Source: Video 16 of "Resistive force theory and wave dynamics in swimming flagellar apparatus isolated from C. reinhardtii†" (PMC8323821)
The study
The authors isolate the flagellar apparatus (two flagella joined at their basal bodies, without the cell body) from a wall-less Chlamydomonas reinhardtii strain (SAG 83.81), reactivate it with ATP, and study flagellar beating, coordination and swimming.

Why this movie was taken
It appears to be one of the additional examples of an unattached apparatus. Phase contrast, greyscale, no fluorescent marker, single panel. Samples were in a 100 µm deep chamber with casein-blocked glass and supplied with ATP. Recording was at 1000 frames per second; the printed clock runs from 0 to 5570 msec. Scale bar 5 µm. Other objects in the field are not identified.

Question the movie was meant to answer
How does an isolated flagellar apparatus move and orient itself over time, and what do its flagella do?

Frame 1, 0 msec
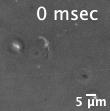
The flagellar apparatus is the pair of Chlamydomonas flagella lifted out of the cell, still joined at the basal bodies where, in intact apparatuses, the distal striated fibre couples them. Each axoneme is a 9+2 array of microtubules. Dynein arms use ATP to slide neighbouring doublets, and because the doublets are tied together and anchored at the base, sliding becomes bending waves that in isolated axonemes usually run from base to tip. With no cell body, membrane control or cell-supplied ATP, the movement depends on the axonemes, their basal coupling and the ATP in the buffer. The movie can therefore test how two linked motors share or oppose thrust and turn the whole structure in water, where inertia is negligible.

At the start, the likely apparatus is the thin curved filament in mid-field. One flagellum holds a strong arc about 7 µm long, ending at a brighter, thicker spot that is probably the basal-body junction. A fainter strand continues from it for about 5 µm, probably the second flagellum, partly out of focus. The curvature fits an axoneme caught mid-bend, but a single frame cannot show beating, since isolated axonemes can also rest curved. The compact bright body nearby remains unidentified.

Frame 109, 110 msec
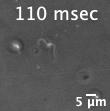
Both flagella are beating, so the curve at the start was a passing bend rather than a resting shape. The first flagellum alternates between a tight hook and a nearly straight rod. The second folds sharply near its base, carries that bend outward as a loop, and straightens with only its tip hooked; this outward progress is visible from 60 to 90 msec, so the bend travels from base to tip. It now shows about 8 µm of length, so its earlier 5 µm was only the part in focus. Dynein sliding is probably switching between opposite sides of each axoneme.

The two are not locked one-to-one: the first hooks near 30, 70 and 105 msec, about every 35 msec, while the second's sharp basal bend returns after about 50 msec. In reactivated cell models, the *trans* flagellum beats about 30–40% faster than the *cis* (PMC3973360), so the faster first one could be *trans*, but nothing here marks it.

The basal junction is thrown about 1 µm every 10 msec, yet ends only about 1.5 µm away, because most of each stroke's recoil is undone by the next.

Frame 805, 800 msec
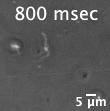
The apparatus turns counterclockwise through most of a full revolution, about 300°, and passes through a compact phase on the way. Its two flagella arch on either side of the junction at 110 and 220 msec and lie nearly end to end by 340. From about 450 to 600 they are foreshortened into a tangle, yet the first flagellum's short bright limb can be followed sweeping on counterclockwise around the junction, so the turn continues through the fold. By 800 this flagellum extends about 8 µm while the other bends sharply near its base. The brief shortening and the loss of focus suggest that the structure also tilts out of the focal plane.

Both flagella keep beating throughout, the second about every 50 msec and the first in roughly 35, so their phase drifts continually. Unequal strokes would probably leave a torque that turns the structure.

The junction ends only about 2.6 µm away, but thrust does not simply cancel: with the beat averaged out, it travels about 9 µm along a counterclockwise loop. Net thrust turns with the body, so the path closes on itself.

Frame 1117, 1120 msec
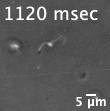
The apparatus keeps turning counterclockwise, now fully in focus, and swims as it turns. Both flagella swing together around the basal junction, the shorter, faster one going from its pose at 800 to pointing toward the unidentified bright body, so the axis turns by about 100° in 320 msec. Both stay traceable, about 8–9 and 12 µm long, so most of this is in-plane rotation rather than tilt.

The flagella curl in opposite senses, toward the same side of the junction, like the breaststroke of an intact cell. Averaged over beats, the junction moves about 10 µm/s with the convex side leading, and the turn curves this path, so it ends only about 3 µm away. Isolated wild-type axonemes carry a strong static curvature (PMC4924999), which fits this shared bend. Equal mirror-image strokes would cancel each other's torque, so the rotation probably reflects a mismatch in rate, amplitude, length or static curvature.

The longer flagellum forms a loop beside the junction near 860, 910, 960, 1010, 1060 and 1110 msec, each loop opening outward to a hooked tip. The shorter one hooks about every 34 msec. They therefore beat near 20 and 29 per second.

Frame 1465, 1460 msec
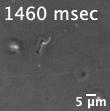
The apparatus tilts out of the focal plane while its counterclockwise turn continues through the fold. Through 1290 the longer flagellum keeps nearly the same heading and fades. The shorter one, bright and foreshortened, sweeps counterclockwise around the junction, from its lead-in pose at 1280 through the far side at 1350–1360, and extends on the opposite side by 1430, so it can be told from its partner through the fold. Both then reopen by 1460 as an S about 10 µm long. Each still shows only about 5 µm, and the junction has dimmed, which fits foreshortening better than smaller bends.

This compact phase comes about 820 msec after the first, roughly the time of one full turn. Intact *Chlamydomonas* cells roll because their flagella beat out of plane (PMC7617974), and unequal flagella without a cell body would probably be left with such a torque too.

The junction ends only about 3 µm away. The dark spot near the flagellar tip stays behind when the flagella fold, so it is not part of the apparatus or tethering it.

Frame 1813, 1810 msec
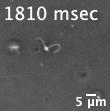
The apparatus tilts back into focus and turns counterclockwise in the plane of view. The basal junction brightens by 1580, and the flagella show 8 and nearly 13 µm by 1810, supporting foreshortening as the reason they looked short at 1460. The shared concave side lies counterclockwise of the shorter flagellum, as it did before the fold, so the apparatus shows the same face and has not been left half-rolled.

The flagella bow into a common C by 1640, then diverge. The shorter one's base swings about 70° while the longer one's swings more than 100°, so their bases turn relative to each other as well as together. The longer one loops beside the junction near 1600, 1650, 1700, 1750 and 1800 msec. Within one of these beats, from 1700 to 1730, its bend can be followed outward to the tip, so dynein-driven bending travels from base to tip and repeats about every 50 msec. The shorter flagellum beats faster, near 28 per second, so the phase between them keeps drifting.

Their curls again oppose like a breaststroke, but unequally, which probably leaves the torque. The junction ends only about 3 µm away, along a curved path.

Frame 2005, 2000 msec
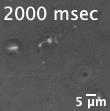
The apparatus tilts out of the focal plane again while still turning and swimming. The looped flagellum unrolls into a nearly straight, sharply angled limb by 1840, and the basal junction is thrown about 2.5 µm roughly opposite to that limb. Without useful inertia, such recoil lasts only while the flagellum pushes on the fluid. The junction ends about 4 µm from its 1810 position, its largest net step so far, but about half of that is the momentary stroke: averaged over beats, it moves about 2 µm, at the same 10 µm/s or so as before.

The longer flagellum loops again near 1860, 1910 and 1960 msec, opening outward each time, so it keeps its 50 msec rhythm as the tilt begins. The shorter one swings counterclockwise by roughly 75° while its partner's base keeps a similar heading from about 1920 to 1970, so this is not a simple rigid in-plane turn.

By 2000 the junction is dimmer and blurred, the longer flagellum appears only in pieces, and the shorter one is foreshortened with a bright end. Probably parts of both now point along the viewing axis, making recurrent three-dimensional reorientation more likely.

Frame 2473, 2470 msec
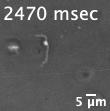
The apparatus tips through the viewing axis and comes back into focus with its two ends exchanged, so this fold is not a tilt that simply returns. From 2070 to 2160 msec the shorter flagellum is a bright stub that shrinks at a nearly constant heading; near 2170 to 2210 only a compact body remains. It then re-emerges on almost the opposite side, and the longer flagellum, which had pointed there, reappears on the other. The sense cannot be followed through the end-on pose, but the flagella keep their order around the junction, as expected if the turn has carried on.

Back in focus, the axis turns counterclockwise by roughly 50° from 2240 to 2470. The longer flagellum loops beside the junction at 2390 and again at 2440, so the 12 µm limb with a hooked tip at 2470 belongs to the next beat. As that loop opens, in only 20 msec, the junction is thrown about 3 µm the opposite way, as expected if the stroke pushes on the fluid. Meanwhile its partner goes from nearly straight to sharply bent near the base.

These different phases probably leave torque unbalanced. The junction ends only about 2.3 µm from its 2000 position because its path curls as the body turns.

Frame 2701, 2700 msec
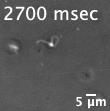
The apparatus stays in focus and keeps turning counterclockwise, and both beats can be followed directly. The longer flagellum forms a loop near its base at about 2500, 2550, 2600, 2650 and 2700 msec; each loop opens outward, leaving only the tip hooked, so its wave travels from base to tip about 20 times per second. Its partner hooks and straightens about every 36 msec, near 28 per second. Unequal beating is therefore plain here, and the phase between the flagella runs through every value in roughly 120 msec.

The partner's base swings counterclockwise by about 75°, and the extended poses of the longer flagellum rotate with it, so most of the turn is shared.

Drifting phase between the flagella probably averages out, leaving a steady torque and a steady thrust. The junction is thrown more than 2 µm as the longer flagellum re-extends by 2620, then slips back on the next stroke. Averaged over beats, it still advances with the convex side leading, at about 10 µm/s, and ends nearly 3 µm from its 2470 position.

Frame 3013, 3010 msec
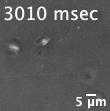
The apparatus tilts out of the focal plane again, and this time the progressive loss of apparent length can be followed. The shorter flagellum shows about 8 µm at 2700 msec but only 3 to 5 µm from 2800 to 2910, mostly with a bright, compact end, probably a distal segment pointing along the viewing axis. Its heading meanwhile swings counterclockwise by roughly 80–90° until 2960, so the in-plane turn and the tilt run together.

Both flagella keep beating as they shorten. The shorter one is extended near 2820, 2850 and 2920 msec and hooked in between, while the longer one loops near 2750 and 2800 before it fades to a faint arc. By 3010 they overlap in a compact body that still changes shape every 10 msec, so arrested curling is unlikely.

Compact phases have now come near 530, 1350, 2170 and 2990 msec, about 820 msec apart, with one full counterclockwise cycle between each pair. The fold is therefore a regular part of each turn, probably a tumble driven by unequal, non-planar beating. The overlap hides the junction, but the bright centre lies only about 3.7 µm from its 2700 position.

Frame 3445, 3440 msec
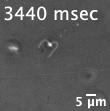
The apparatus tilts back into focus and resumes its counterclockwise turn, so the compact body at 3010 msec was a passing projection or overlap, not arrested curling. The shorter flagellum reappears first: its stub swings around the junction from 3000 and extends by 3080. The longer one grows to a faint strand and is sharp by 3230. From then to 3440 both bases turn roughly 60–90° around the junction, about as in earlier in-focus spells.

The longer flagellum loops beside the junction near 3250, 3300, 3350 and 3400 msec, each loop opening outward until it extends 11–13 µm with a hooked tip. Its partner is just as active, hooking near 3260, 3300, 3330, 3370, 3400 and 3440, about every 35 msec. The rates seen in earlier spells have thus come back unchanged after the fold, and in the same flagella: the shorter one is again the faster.

The two still curl toward a shared side, breaststroke-like. The junction is thrown about 3 µm as the long flagellum extends between 3350 and 3370, then falls back, and it ends about 3 µm from the bright centre at 3010.

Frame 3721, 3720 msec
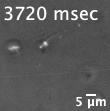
The apparatus starts another tilt out of the focal plane with both flagella active and both turning. The longer flagellum loops near 3450, 3500, 3550 and 3600 msec, opening between loops to nearly its full 12–13 µm. The shorter one hooks about every 35 msec and is tightly hooked at 3580. The two rhythms, about 20 and 28 per second, therefore persist into the tilt.

The turn is shared. The shorter flagellum's base swings roughly 80° counterclockwise, and the longer one's extended heading advances by about 50° from 3420 to 3570 and further by 3620. By 3630 they lie nearly end to end.

The shorter flagellum then shrinks from about 6 to 3 µm, keeping a bright end, while the longer one fades yet still spans about 8 µm. Since the shorter one is beating at its usual rate, this fits the axis tipping better than extra bending, probably through unbalanced non-planar beating. The junction ends only about 2.4 µm away.

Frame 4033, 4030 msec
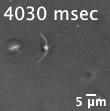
The apparatus tips through the viewing axis and returns with its two ends exchanged, like the fold near 2170. At 3770 msec the shorter flagellum is still a small hook at its old heading, and by 3820 a strand of about 4 µm leaves the bright junction on nearly the opposite side. That strand lengthens to about 7 µm by 3930 while the other flagellum is still a stub of roughly 3 µm. By 4030 both show about 8 µm in a nearly symmetric C. This staggered return fits an axis swinging past the line of sight better than both flagella simply uncurling, though beating contributes.

Compact poses have now appeared near 530, 1350, 2170, 2990 and 3790, about 820 msec apart, strengthening the case for a regular tumble, probably driven by non-planar beating. Each time, the shorter flagellum emerges at about the same heading and the shared concave side keeps the same handedness around it, so the same face returns once per turn.

In focus, the shorter flagellum swings counterclockwise by some 30–45° from 3820. The junction ends only about 2 µm away. The near-symmetry at 4030 is a passing phase match: 10 msec later the longer flagellum is already bent sharply at its base.

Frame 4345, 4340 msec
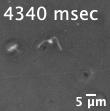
The apparatus turns counterclockwise in focus while moving about 4 µm along a curve, so net thrust clearly survives cancellation. Both flagella curl toward a shared side, and the basal junction leads on the opposite side, its direction changing as the apparatus turns. With the beat averaged out it moves about 3.5 µm, near the 10 µm/s of earlier in-focus spells. This resembles an intact cell's forward breaststroke, bent into an arc by unequal sides.

The strokes are plainly unequal. The longer flagellum bends sharply at its base near 4040, 4090, 4140, 4190, 4240, 4290 and 4340 msec, and between these poses it loops, opens and straightens, so it beats every 50 msec. Its partner hooks about every 35 msec. Roughly seven fast beats thus fit into five slow ones, and similar combined poses return after about 100 msec only by near-coincidence.

From 4140 to 4340 both bases turn roughly 50°, and the longer flagellum's distal limb turns similarly. Most of this is therefore shared in-plane rotation, probably driven by torque the mismatched strokes leave unbalanced.

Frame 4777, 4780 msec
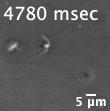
The apparatus tilts out of the focal plane and back while its counterclockwise turn carries straight on, and this fold shows it directly. The shorter flagellum coils beside the junction by 4420 while the longer one straightens to roughly 9–11 µm, then fades by 4490 before both are compressed. Between 4550 and 4690 the shorter flagellum's bright, foreshortened limb swings counterclockwise around the junction, with its own beat superimposed, and ends on nearly the opposite side. Over the whole 440 msec it turns about 260°, faster than when in focus. Such a speed-up is expected when an axis swings close to the line of sight, since a small tilt then makes a large change of heading.

The compact phase centred near 4590 comes about 800 msec after the one at 3790, so a regular tumble, probably from unequal non-planar beating, looks more likely. Both flagella open by 4780 into a nearly symmetric C, about 6 µm per side, with the concave side again counterclockwise of the shorter flagellum. The same face is therefore in view, and a lasting half-roll is unlikely.

The junction ends only about 3 µm away: the turn has redirected the preceding travel.

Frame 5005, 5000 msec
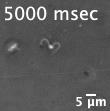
The apparatus stays in focus and continues its counterclockwise turn in the same sense as before the fold. The flagella's shared concave side goes from facing the bright body at 4780 msec to facing about a quarter-turn further round by 5000. The shorter flagellum's base swings about 60°, its partner's around 100°, so part of the partner's swing is its own beating.

That longer partner is bent tightly near its base at 4890, loops at 4900, extends about 11 µm with a hooked tip by 4930, and loops again near 4950 and 5000, so the loops are about 50 msec apart. Each bend runs from base to tip. The shorter flagellum hooks near 4820, 4850, 4890, 4920, 4950 and 4990, about every 34 msec. The same two unequal rates have therefore survived six folds, and each has stayed with the same flagellum.

The junction ends only about 2 µm away, but nearly all of that is net advance once the beat is averaged out, at about 10 µm/s. The strokes cancel within each beat far more than they do over many beats.

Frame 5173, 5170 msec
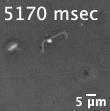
The apparatus stays in focus and swims convex side first in a two-steps-forward, one-step-back pattern, because the longer flagellum's alternating strokes don't fully cancel. At 5030, 5090 and 5140 msec this flagellum trails backward from a bend near its base, and the basal junction is at its furthest forward each time. As the flagellum loops and reopens in between, the junction slips back 1–3 µm. It gains roughly 3 µm overall, much like the rocking advance of a breaststroking cell, and gains about 1 µm with each 50 msec beat.

The junction's rocking follows the longer flagellum one-for-one, so this one sets the main push. Its bend runs from base to tip within each beat. The partner meanwhile hooks near 5020, 5060, 5100, 5140 and 5170, a faster rhythm that adds a smaller, drifting contribution.

Turning continues during the advance: the shorter flagellum's base swings about 60° counterclockwise from 5000 to 5170, and the extended longer one about 40° from 5020 to 5170. The forward direction therefore keeps rotating, and the path is curved.

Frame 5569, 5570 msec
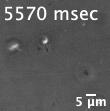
The apparatus turns and then tilts out of the focal plane again, and the movie ends within this fold. By 5370 msec both flagellar bases have swung counterclockwise by roughly 70°, so this turn is largely shared. The longer flagellum goes from hooked at its tip to looped over the junction, then fades, while its partner stays sharp at about 7–8 µm. Loss of focus on one side first suggests that the axis is tipping, with curling unable to explain it alone. The partner then shortens too, and by 5490 a compact body about 3 µm long remains. A thin limb of about 4 µm flashes out at 5540 and is folded again by 5570.

The partner's stub keeps extending and hooking inside the fold, for example at 5410, 5450–5460 and 5480, so beating has not stopped. This compact phase, from 5440 onward, follows the one near 4590 by about the usual interval, so a recurrent tumble, probably driven by unequal, non-planar beating, remains likely.

The bright centre lies only about 2 µm from the junction's 5170 position: the flagella still push, but the turning body keeps redirecting the thrust.

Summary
The flagellar apparatus is two axonemes joined at their basal bodies. Dynein uses ATP from the buffer to slide microtubule doublets, and this sliding becomes bending waves that run from base to tip. Both flagella beat throughout, at different rates: the longer one (about 12 µm) every 50 msec, near 20 per second, and the shorter one (about 9 µm) every 35 msec, near 28 per second. Unequal strokes probably leave a steady torque.

The apparatus turned counterclockwise in every in-focus spell, by about 250–350° per second, always showing the same face. Once per turn it became compact, near 530, 1350, 2170, 2990, 3790, 4590 and from 5440 msec, about every 0.82 s, probably as its axis tilted out of the focal plane. The shorter flagellum could be followed sweeping on counterclockwise through most of these folds. Near 2170 and 3790 it passed almost end-on and its sense was hidden. If those two also continued, the total is about six and a half turns.

Thrust did not simply cancel. Averaged over beats, the apparatus swam at about 10 µm/s with the convex side and junction leading, but its forward direction turned with it, so the path curled into loops about 3 µm across. After 5.6 s its bright centre lay only about 2 µm from the junction's starting position.

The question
The movie largely answers it. The unattached apparatus tumbles: it turns steadily in one sense, tilts out of focus once per turn, and swims in tight loops rather than away. The 4340 frame best shows both flagella bent toward a shared side, breaststroke-like, and the advance from 5000 to 5170 shows the longer flagellum rocking the junction forward. The 3010 and 5570 frames show the compact phase. Its exact three-dimensional path and the identity of *cis* and *trans* remain unresolved. With images 10 msec apart, a beat above 50 per second would be misread, but the smooth outward travel of each bend argues against that.

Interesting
1. The compact phase recurs with each turn. Non-planar beating might drive it: in intact cells such beating produces a roll of 1–2 Hz (PMC7617974), close to the 1.2 Hz here. I am confident of the recurrence, less of the cause. Three-dimensional holographic tracking could test it; immotile apparatuses without ATP would control for passive tumbling.

2. The flagella beat at 20 and about 28 per second, a ratio near 1.4, and are not locked one-to-one. In reactivated cell models the *trans* flagellum is 30–40% faster than the *cis* (PMC3973360), so the shorter, faster one may be *trans*; its shorter length could also matter. The basal link is apparently too weak to lock them here. Confidence is high for the rates, low for the identity. Varying calcium or disrupting the distal striated fibre would test the coupling.

3. Turning hides swimming. Because thrust rotates with the body, a swimmer moving at about 10 µm/s gains almost no distance. A more equal pair of flagella should turn less and travel further. Confidence is moderate, since tilt hides part of each loop. Many apparatuses with measured beat rates and a basal-body marker could test it.

